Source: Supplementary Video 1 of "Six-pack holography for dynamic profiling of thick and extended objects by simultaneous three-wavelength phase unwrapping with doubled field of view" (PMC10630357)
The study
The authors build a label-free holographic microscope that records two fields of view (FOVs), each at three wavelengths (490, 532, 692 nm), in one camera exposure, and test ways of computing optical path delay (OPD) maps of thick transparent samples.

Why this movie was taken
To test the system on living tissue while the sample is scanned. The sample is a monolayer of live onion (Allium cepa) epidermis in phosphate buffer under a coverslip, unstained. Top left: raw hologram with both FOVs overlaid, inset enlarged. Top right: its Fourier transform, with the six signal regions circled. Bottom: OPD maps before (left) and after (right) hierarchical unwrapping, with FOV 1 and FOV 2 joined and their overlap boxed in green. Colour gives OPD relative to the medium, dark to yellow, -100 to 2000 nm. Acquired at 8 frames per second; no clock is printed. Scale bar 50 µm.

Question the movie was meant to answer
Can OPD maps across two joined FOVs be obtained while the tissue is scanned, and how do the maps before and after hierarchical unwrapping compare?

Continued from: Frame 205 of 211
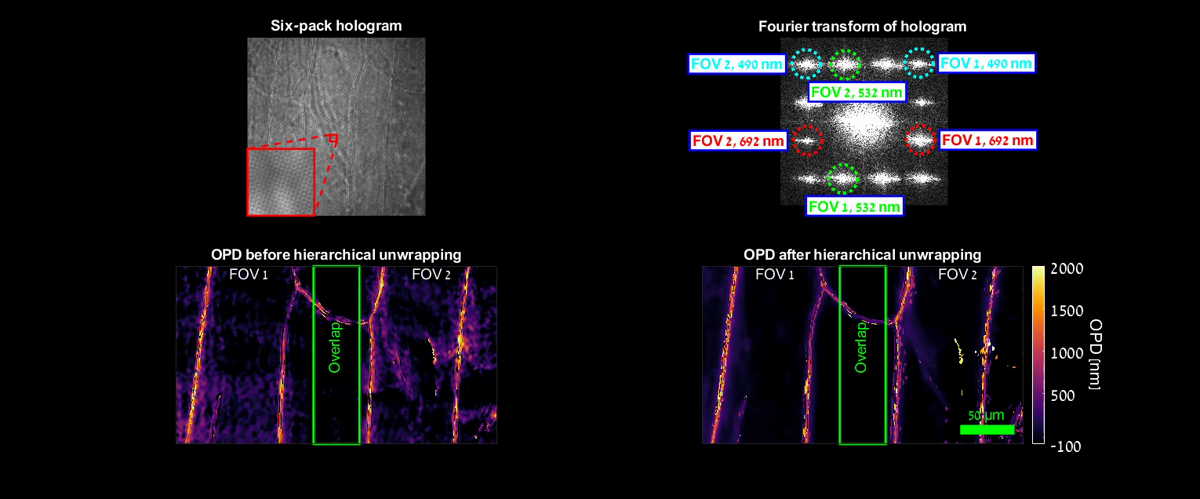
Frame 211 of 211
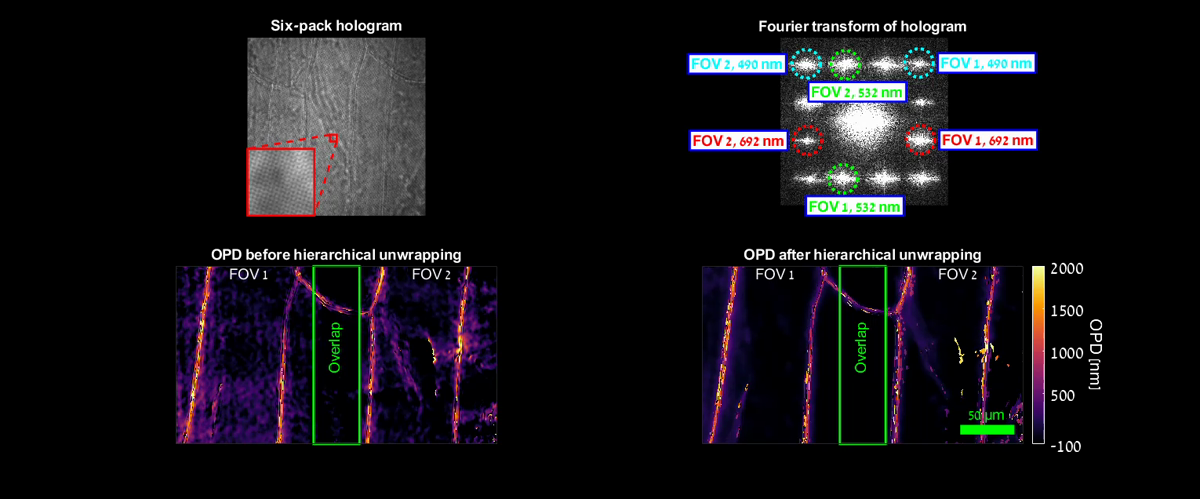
The epidermis ends the movie as it began, an intact sheet of wall-bound cells carried passively by the scan. Over the last 0.75 s, both junctions of the curved end wall advance together by about 10 µm along the cells' length, somewhat faster than before. Its bow and both attachments hold, so the cellulose-pectin walls show no response to being moved. The parallel lines in this wall persist, but still cannot separate a tilted wall from diffraction.

The cluster of specks by the far side wall again stays put, supporting residual phase error. The slanting wedge in the neighbouring cell behaves differently: it moves with the junction within about 1 µm and keeps its taper. It is therefore part of the tissue, either a stable cytoplasmic strand or a fold or tilt of the wall. No nucleus has appeared in the next cell, and no protoplast visibly retracts.

Across both joined fields, the maps resolved walls, this faint wedge and, earlier, a nucleus and one small body during motion. Unwrapping cleaned the interiors; no streaming was seen, though fine organelles were below what could be followed.

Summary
Onion epidermal cells are joined by stiff cellulose-pectin walls. In living cells, a watery vacuole normally fills most of the interior and turgor presses the protoplast outward. Upright walls delay light most, often above 1000 nm; most of each interior stays near zero. One nucleus, about 20 µm across, gives about 300 nm.

The tissue stayed still for almost 3 s, crept back about 2 µm, and from about 4.4 s was carried unevenly along the cells' length for roughly 170 µm. It rested at about 19.3–20.6 s, slipped back 2 to 4 µm, and moved on until 26.25 s. Walls, junctions and nucleus travelled together, the nucleus holding its place within about 1 µm until it began leaving the field near 11.5 s. A small ring-like body in the next file held its place beside the wall within about 2 µm until about 14 s. A curved end wall, fully visible by 10 s, kept its bow and attachments, and the next cell of its file followed. From about 12 s, a faint wedge tapering from that wall's junction into the neighbouring cell travelled with the tissue.

No plasmolysis, growth or deformation appeared. No streaming was seen, but fine organelles could not be followed, so streaming, and with it viability, was not properly tested.

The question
The movie partly answers it. OPD maps across both fields were obtained during scanning: the curved end wall crosses the overlap without a visible break at frames 97 and 211, and the nucleus is readable in motion at frame 52. Unwrapping removes much interior haze (in one cell, from about a third of the area to under a tenth at frames 170 and 211), makes the nucleus more even (frames 1 and 52) and leaves faint real structure visible, such as the wedge at frame 191. It is not error-free: specks fixed in the field while tissue slides past persist or multiply beside the far wall (frames 170 and 211), and broken patches appear on walls when motion starts. No independent thickness or index measurement is shown, so the maps look cleaner, but their quantitative accuracy is not tested.

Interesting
1. The nucleus and one small body held their positions relative to the walls while visible, for about 11 and 14 s. At the roughly 2.5 µm/s of the fastest particles in other onion epidermis (PMC2504477), free transport would have carried either more than 25 µm. They may be anchored by actin strands, or the small body may lie on the wall. I am fairly sure of the stillness, unsure of the cause. Test: image stationary tissue for minutes, with and without latrunculin.

2. Both end walls bow the same way and the visible bow persists through scanning. This could reflect growth history or unequal pressure between neighbours. The bow is clear; its cause is a guess. Test: pressure-probe adjacent cells, and check whether the bow relaxes in mannitol.

3. The faint wedge beside the curved wall's junction narrows to a tail some 70 µm out and keeps its place relative to the junction within 1 to 2 µm for over 13 s. I am confident that it belongs to the tissue and is not a phase error. It could be a cytoplasmic strand, a wall fold or material beneath the layer. A second faint band, beside the far wall near the other end wall's junction, also moves with the tissue; that would fit tilted or creased wall at junctions, but this is a guess. Test: refocus through depth and label actin or cytoplasm.

